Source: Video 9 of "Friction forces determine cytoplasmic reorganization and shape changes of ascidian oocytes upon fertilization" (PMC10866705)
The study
The authors film dechorionated oocytes of the ascidian Phallusia mammillata at fertilization and ask how the actin cortex and the myoplasm, a mitochondria-rich layer beneath it, relate to changes in cell shape. Untreated oocytes are known to form a transient bulge, the contraction pole, at the vegetal pole.

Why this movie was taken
It is a perturbation test. The unfertilized oocyte was centrifuged (1 h, 1,500 g, Ficoll gradient) to move myoplasm away from the vegetal cortex, then fertilized under the microscope. Top left: brightfield. Top right: actin (Utrophin-Venus, green), maximum projection. Bottom: myoplasm (MitoTracker Deep Red, blue); by the printed labels, left is a central slice and right a maximum projection (the caption says the reverse). Frames are 16 s apart; early ones are marked "Unfert.", later ones carry a clock, apparently min:s, ending at 11:12. The poles are not labelled. Scale bar 30 µm.

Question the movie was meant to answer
After fertilization of a centrifuged oocyte, what happens, if anything, to cell shape, cortical actin and myoplasm?

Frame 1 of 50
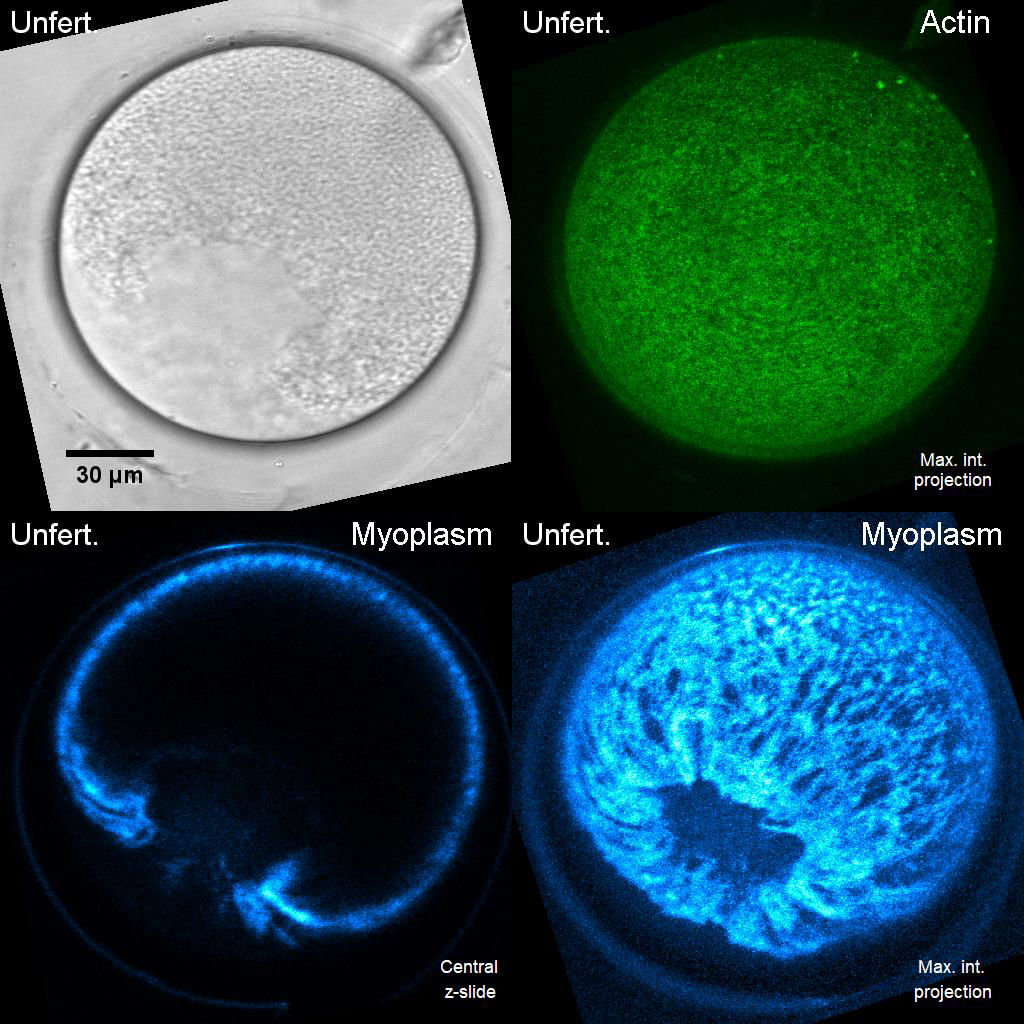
The system is a single ascidian oocyte about 145 µm across. Beneath its plasma membrane lies a thin contractile cortex of actin and myosin, with the mitochondria-rich myoplasm just under that and yolky cytoplasm filling the interior. In normal ascidian eggs the myoplasm lines most of the cortex but is sparse at the animal pole, where the meiotic spindle sits. From other work, fertilization makes the actin cortex contract toward the vegetal pole and carry the myoplasm there (PMC8884010), before the contraction pole forms. Displacing the myoplasm tests whether the bulge depends on where this layer lies, or whether the cortex can shape the cell without it.

The oocyte is still unfertilized and at rest. It is round, and Utrophin-Venus shows actin over the whole surface, about a third weaker on the side away from the myoplasm gap but with no cap or sharp border. The bright patch that marks the animal pole in untreated oocytes of this study is not evident. The myoplasm, however, is disrupted: MitoTracker traces a continuous subcortical layer that breaks at one wide gap, where its edges are thickened and folded inward. Brightfield shows smooth, granule-poor cytoplasm there, probably organelles stratified by centrifugation. Actin still covers this region, so cortex and myoplasm have been uncoupled locally. The gap may be the cleared vegetal cortex, but with unmarked poles an enlarged animal gap remains possible.

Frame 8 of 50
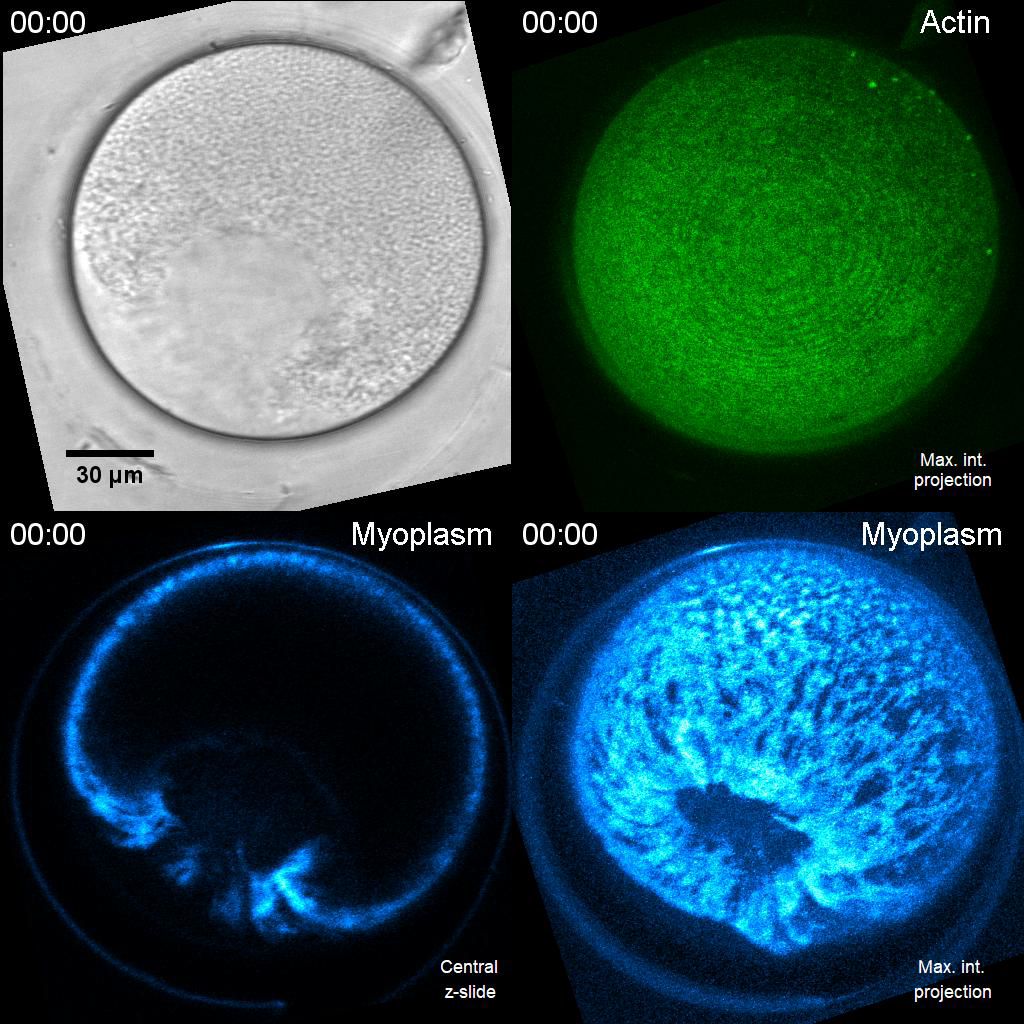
The oocyte stays mechanically quiet for nearly two minutes, up to the moment the clock marks as time zero, but its cortical actin starts to change just before then. Utrophin-Venus is steady through the first frames, then rises by roughly a tenth on the gap side over the last two, while the opposite side stays level. This may be the first cortical response, beginning shortly before the marked zero; sperm entry and calcium are not imaged. The cell remains essentially round, with no cap or contracted patch, and the faint concentric rings are probably from projecting optical slices of a curved surface, not actin cables. So no cortical contraction is visible yet.

The displaced myoplasm keeps its thick, folded edges flanking the gap. Before time zero, however, a few faint MitoTracker-rich strands become visible in the gap in the central slice, and in projection the gap shrinks by about a quarter. The myoplasm may be slowly relaxing back after centrifugation, or a slight rotation may have brought different strands into the slice. Either way, the subcortical layer remains locally disrupted as the test begins.

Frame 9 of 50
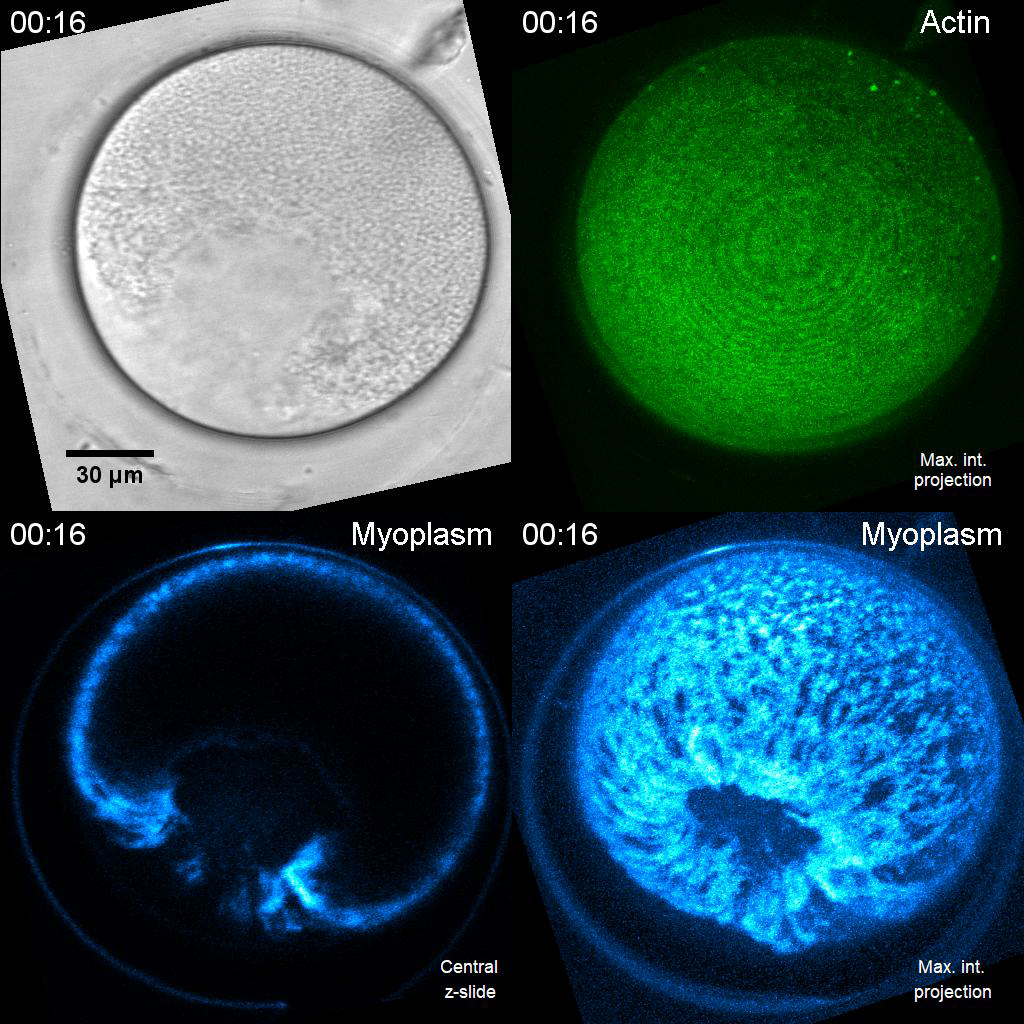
The oocyte's cortex is beginning to respond, but it has not yet clearly contracted. The cell stays round 16 s after time zero, with no bulge and no measurable change in length or width. Utrophin-Venus still covers the whole surface, but the asymmetry that began just before time zero is growing: the signal is still rising toward the myoplasm gap and has now started to fall, by just under a tenth, on the side away from it. Opposite changes at the two ends argue against bleaching or a focus shift and fit an early flow of actin toward the gap, though local assembly and disassembly would look similar.

The myoplasm sheet changes in texture. Its mesh looks tighter, with some pores between the MitoTracker-rich strands narrowed or rearranged, while the gap keeps roughly its size and moves with the cell. Early cortical tension could be dragging and compacting the attached layer, though a small rotation would also change the projected mesh. The thick, folded edges and the isolated strands persist, so the disrupted region has not been refilled.

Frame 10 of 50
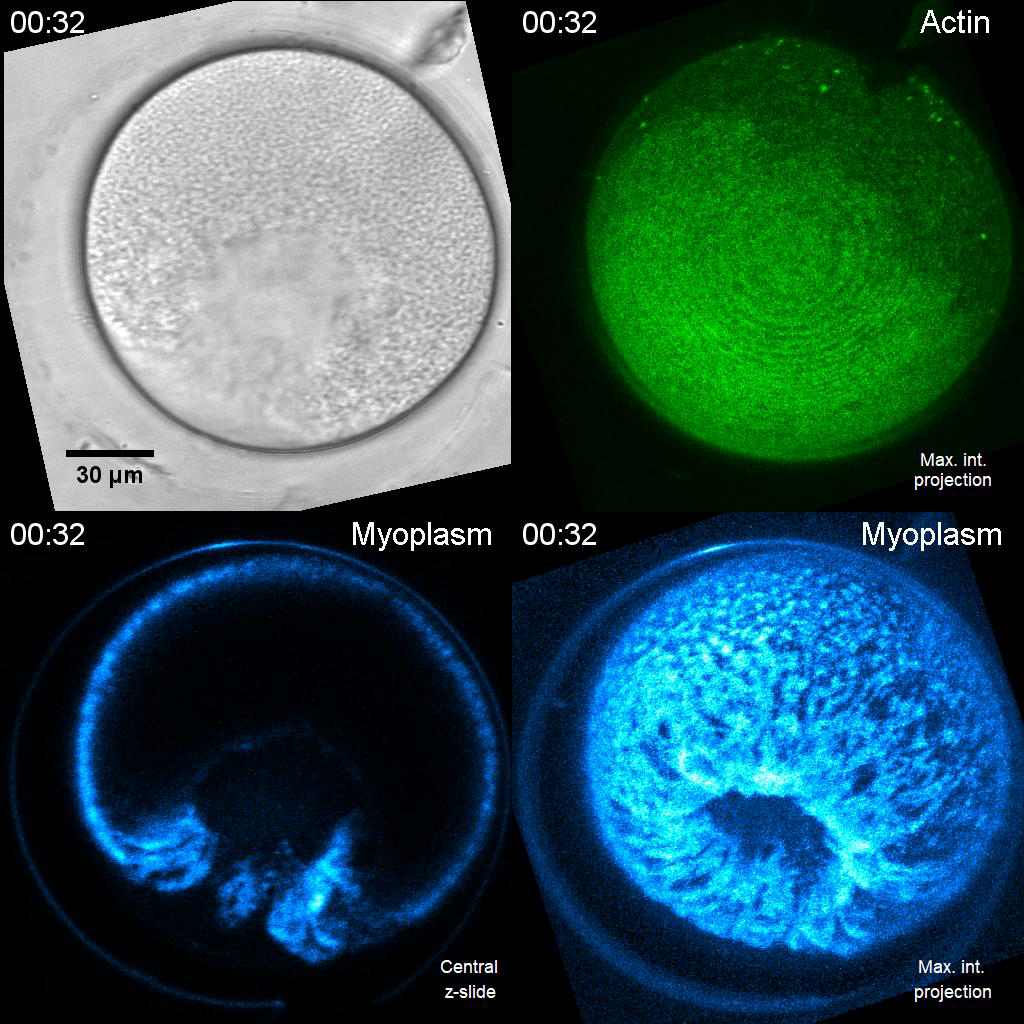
The oocyte's cortex has now begun a polarized contraction toward the side carrying the myoplasm gap. Utrophin-Venus has dropped over a region on the opposite side, leaving scattered bright spots and a clearer border with the actin-rich remainder, and a nearly actin-free notch opens at the cell's edge within that region. This fits an actomyosin sheet retracting from a weakened zone, although local actin disassembly could contribute. If the contraction runs animal to vegetal, as in normal eggs, the gap is probably vegetal, as intended.

The myoplasm seems to be carried along. Its layer dims at the far side, while in the central slice its edges thicken into stacked folds and the isolated strands grow. In projection, radial pleats crowd around a somewhat smaller, rounder gap. Converging cortex could be compressing and buckling the layer, though slight rotation may also bring new strands into the slice. The cell is about 2% longer toward the gap, with no bulge; an untreated oocyte also lengthens at this stage, but more. Cortical reorganization precedes any large shape change.

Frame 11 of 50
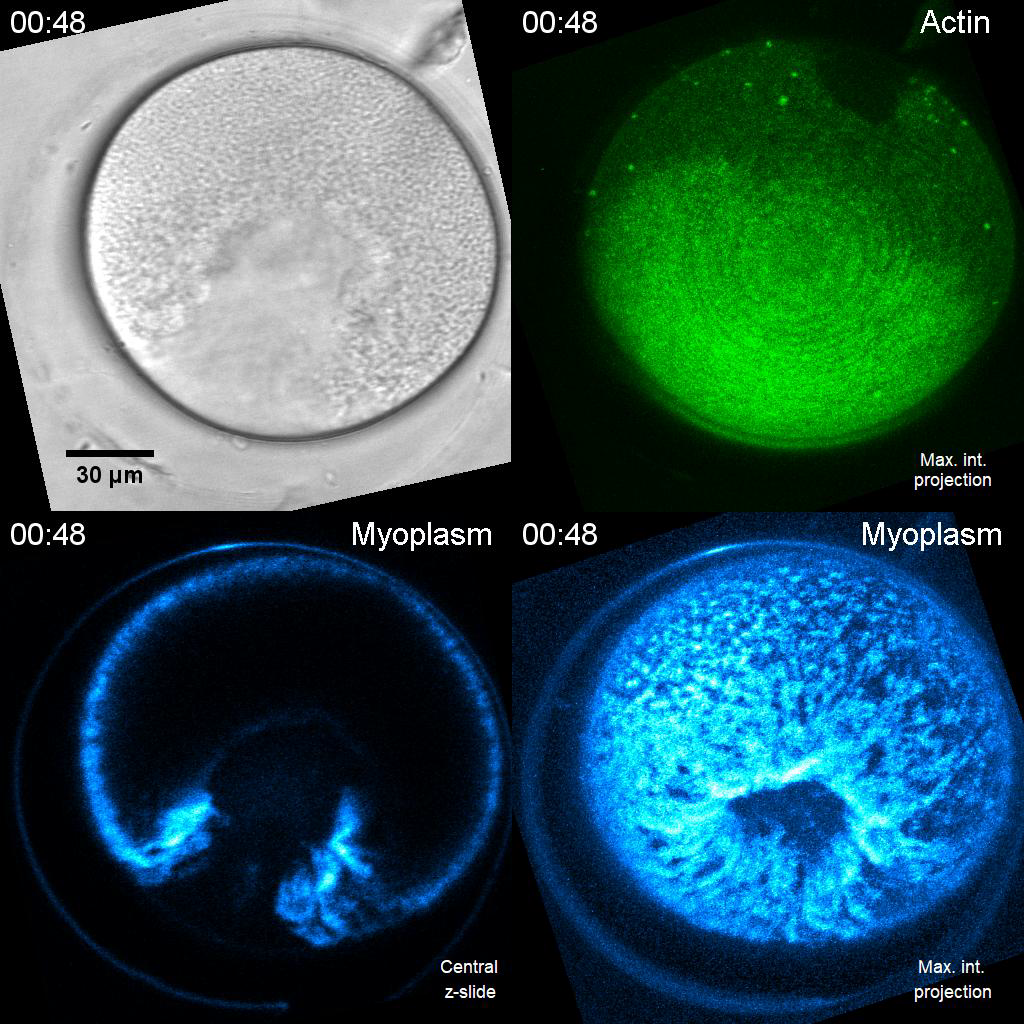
The cortical contraction is progressing rapidly and now begins to deform the oocyte. The boundary of dense Utrophin-Venus has advanced well toward the gap side within 16 s, leaving roughly the far third of the visible surface dim with sparse spots, while the remaining cortex brightens near the gap. An expanding depleted zone with a brighter opposite cap supports actomyosin flow over simple actin loss. Within the depleted zone the notch has grown into a sharply bounded, almost actin-free hole. The thinned cortex has probably torn or retracted locally under tension; similar holes open in the animal half of an untreated oocyte, so this is not an effect of the displaced myoplasm.

The cell's brief lengthening reverses: it shortens by about 3% along this axis, without widening in this view, and flattens on the gap side. Tension in the contracting cap probably flattens its surface; no bulge is visible.

The myoplasm fragments into separated clusters at the far side, as if stretched, while one gap edge packs into a dense inward wedge. The isolated strands leave the central slice, perhaps by joining an edge or moving out of plane. Actin thus concentrates over a gap that remains open.

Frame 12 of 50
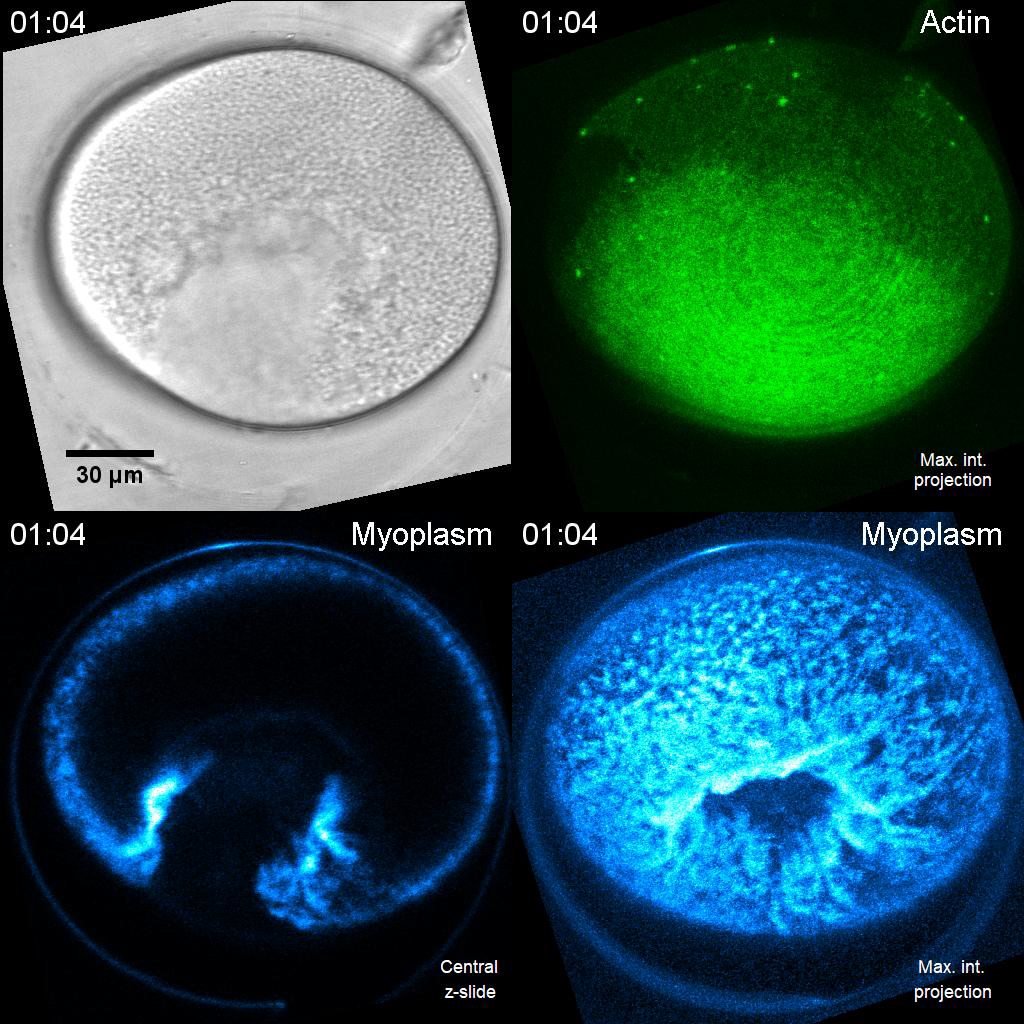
The oocyte has entered its fast shape change: the contracting cortex now squeezes it along the contraction axis and pushes cytoplasm sideways. In 16 s the cell becomes about 3% shorter along this axis and about 9% wider across it. The widening is lopsided, with one flank moving out roughly 12 µm while the opposite flank barely shifts, and the surface between the swelling flank and the gap straightens. A new, almost actin-free hole opens in the cortex of the swelling flank in the same frame, while the earlier hole refills with weak Utrophin-Venus. The cell probably yields where its cortex is weakest, although which came first, hole or swelling, cannot be told at this frame rate. Actin brightens further in the gap-side cap, but its border advances only modestly. This broad flank swelling is not yet a contraction pole.

The myoplasm deforms with the cell. Its layer looks thicker and more diffuse in the swelling flank, and the nearby gap edge swings from a broad wedge into a narrow, steep fold. In projection the gap is compressed along the axis beneath a longer, dense ridge, consistent with buckling, yet it stays open. Strong cortical contraction thus proceeds over a myoplasm-poor region.

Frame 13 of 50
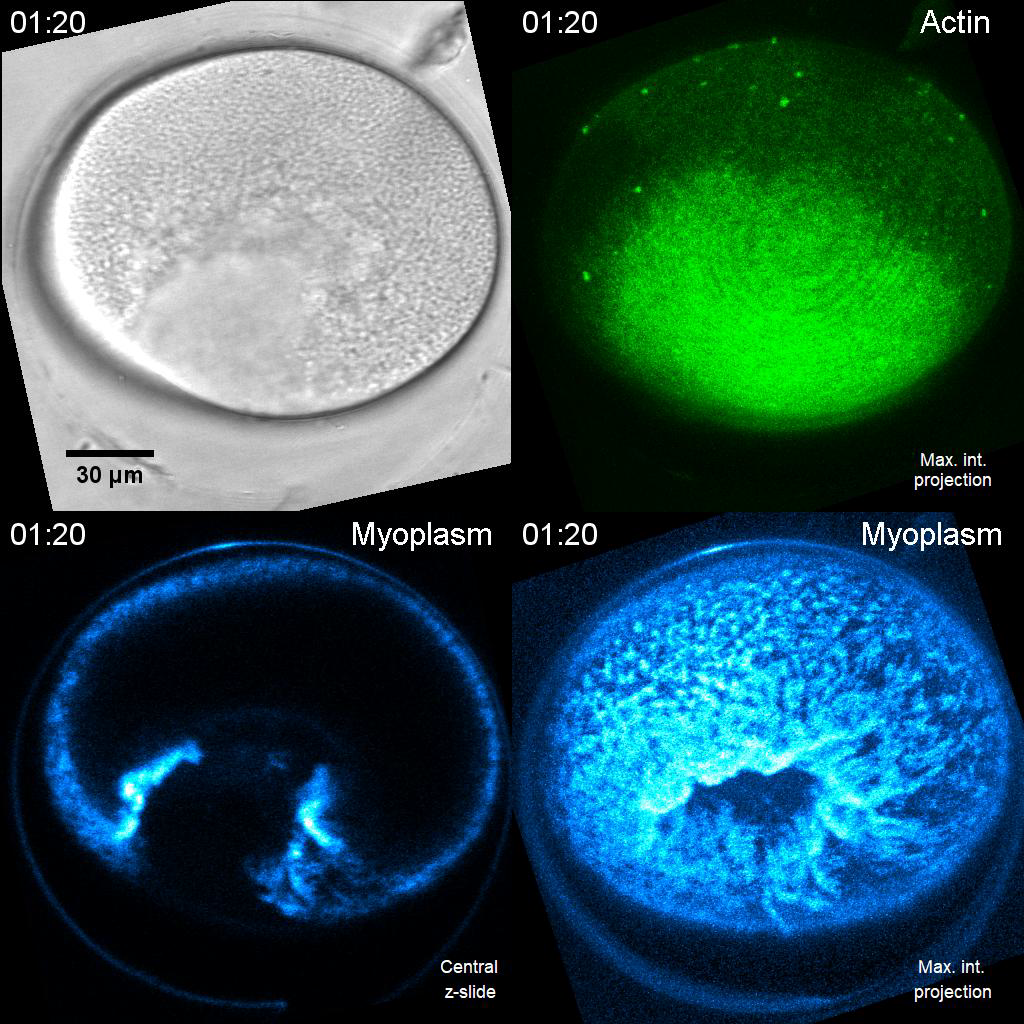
The contraction is now closing in around the vegetal-directed actin cap rather than just sweeping along the axis. Utrophin-Venus withdraws from both flanks, so the dense actin becomes a narrower, bright cap, while its leading border advances little. A few actin spots beside one flank shift slightly toward the cap, which favours cortical flow over local disassembly alone.

The oocyte shortens by roughly another 3% along the axis, but its rapid widening pauses. Displaced cytoplasm may therefore be moving in depth, out of this view. The surface beside the gap flattens further, with no distinct contraction pole.

The myoplasm is still folding: one gap edge extends a longer inward fold and shifts toward the swollen flank, while the other frays into branches. A small MitoTracker-rich speck appears in the central slice, perhaps drifting in from another plane. The gap stays open, and smooth cytoplasm lies against the flattened surface, so the cap still contracts over a region lacking its normal myoplasm layer.

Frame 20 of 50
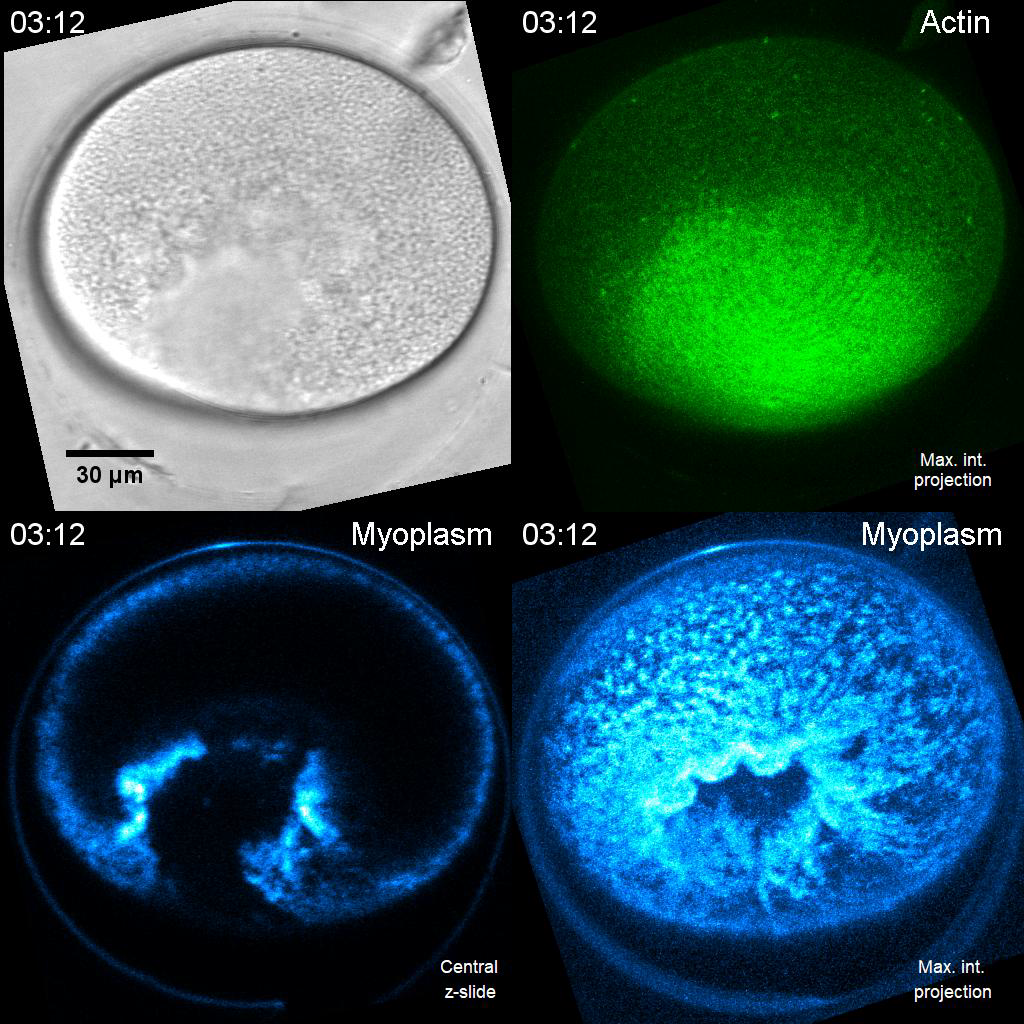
The fast contraction has given way to a slower hold. Utrophin-Venus retracts further at first, mainly along the cap's flanks and leading border, then stalls by about 02:40: the cap's sharp edge blurs and its outer parts dim. It is still about 100 µm across, whereas in an untreated oocyte filmed in the same way the cap has shrunk by this time to a compact vegetal patch of about 65 µm. Here the contraction may stop short because the folded myoplasm resists it, or because centrifugation weakened the cortex. In the depleted cortex the spots fade and weak, even signal fills the actin-free holes. Cortical flow has probably largely stopped, with actin turning over or spreading back, although Utrophin cannot report myosin activity or tension.

The oocyte stays flattened along the contraction axis, almost unchanged in length and width, with no contraction pole. Residual tension or slow viscous recovery could hold this shape.

The myoplasm also keeps its deep folds, but its edges near the surface spread: one gains a broad lobe and the other loosens into a mesh, narrowing the gap without closing it. The single speck becomes a persistent row of MitoTracker-rich fragments between the inner fold tips, probably part of the folded rim entering this slice.

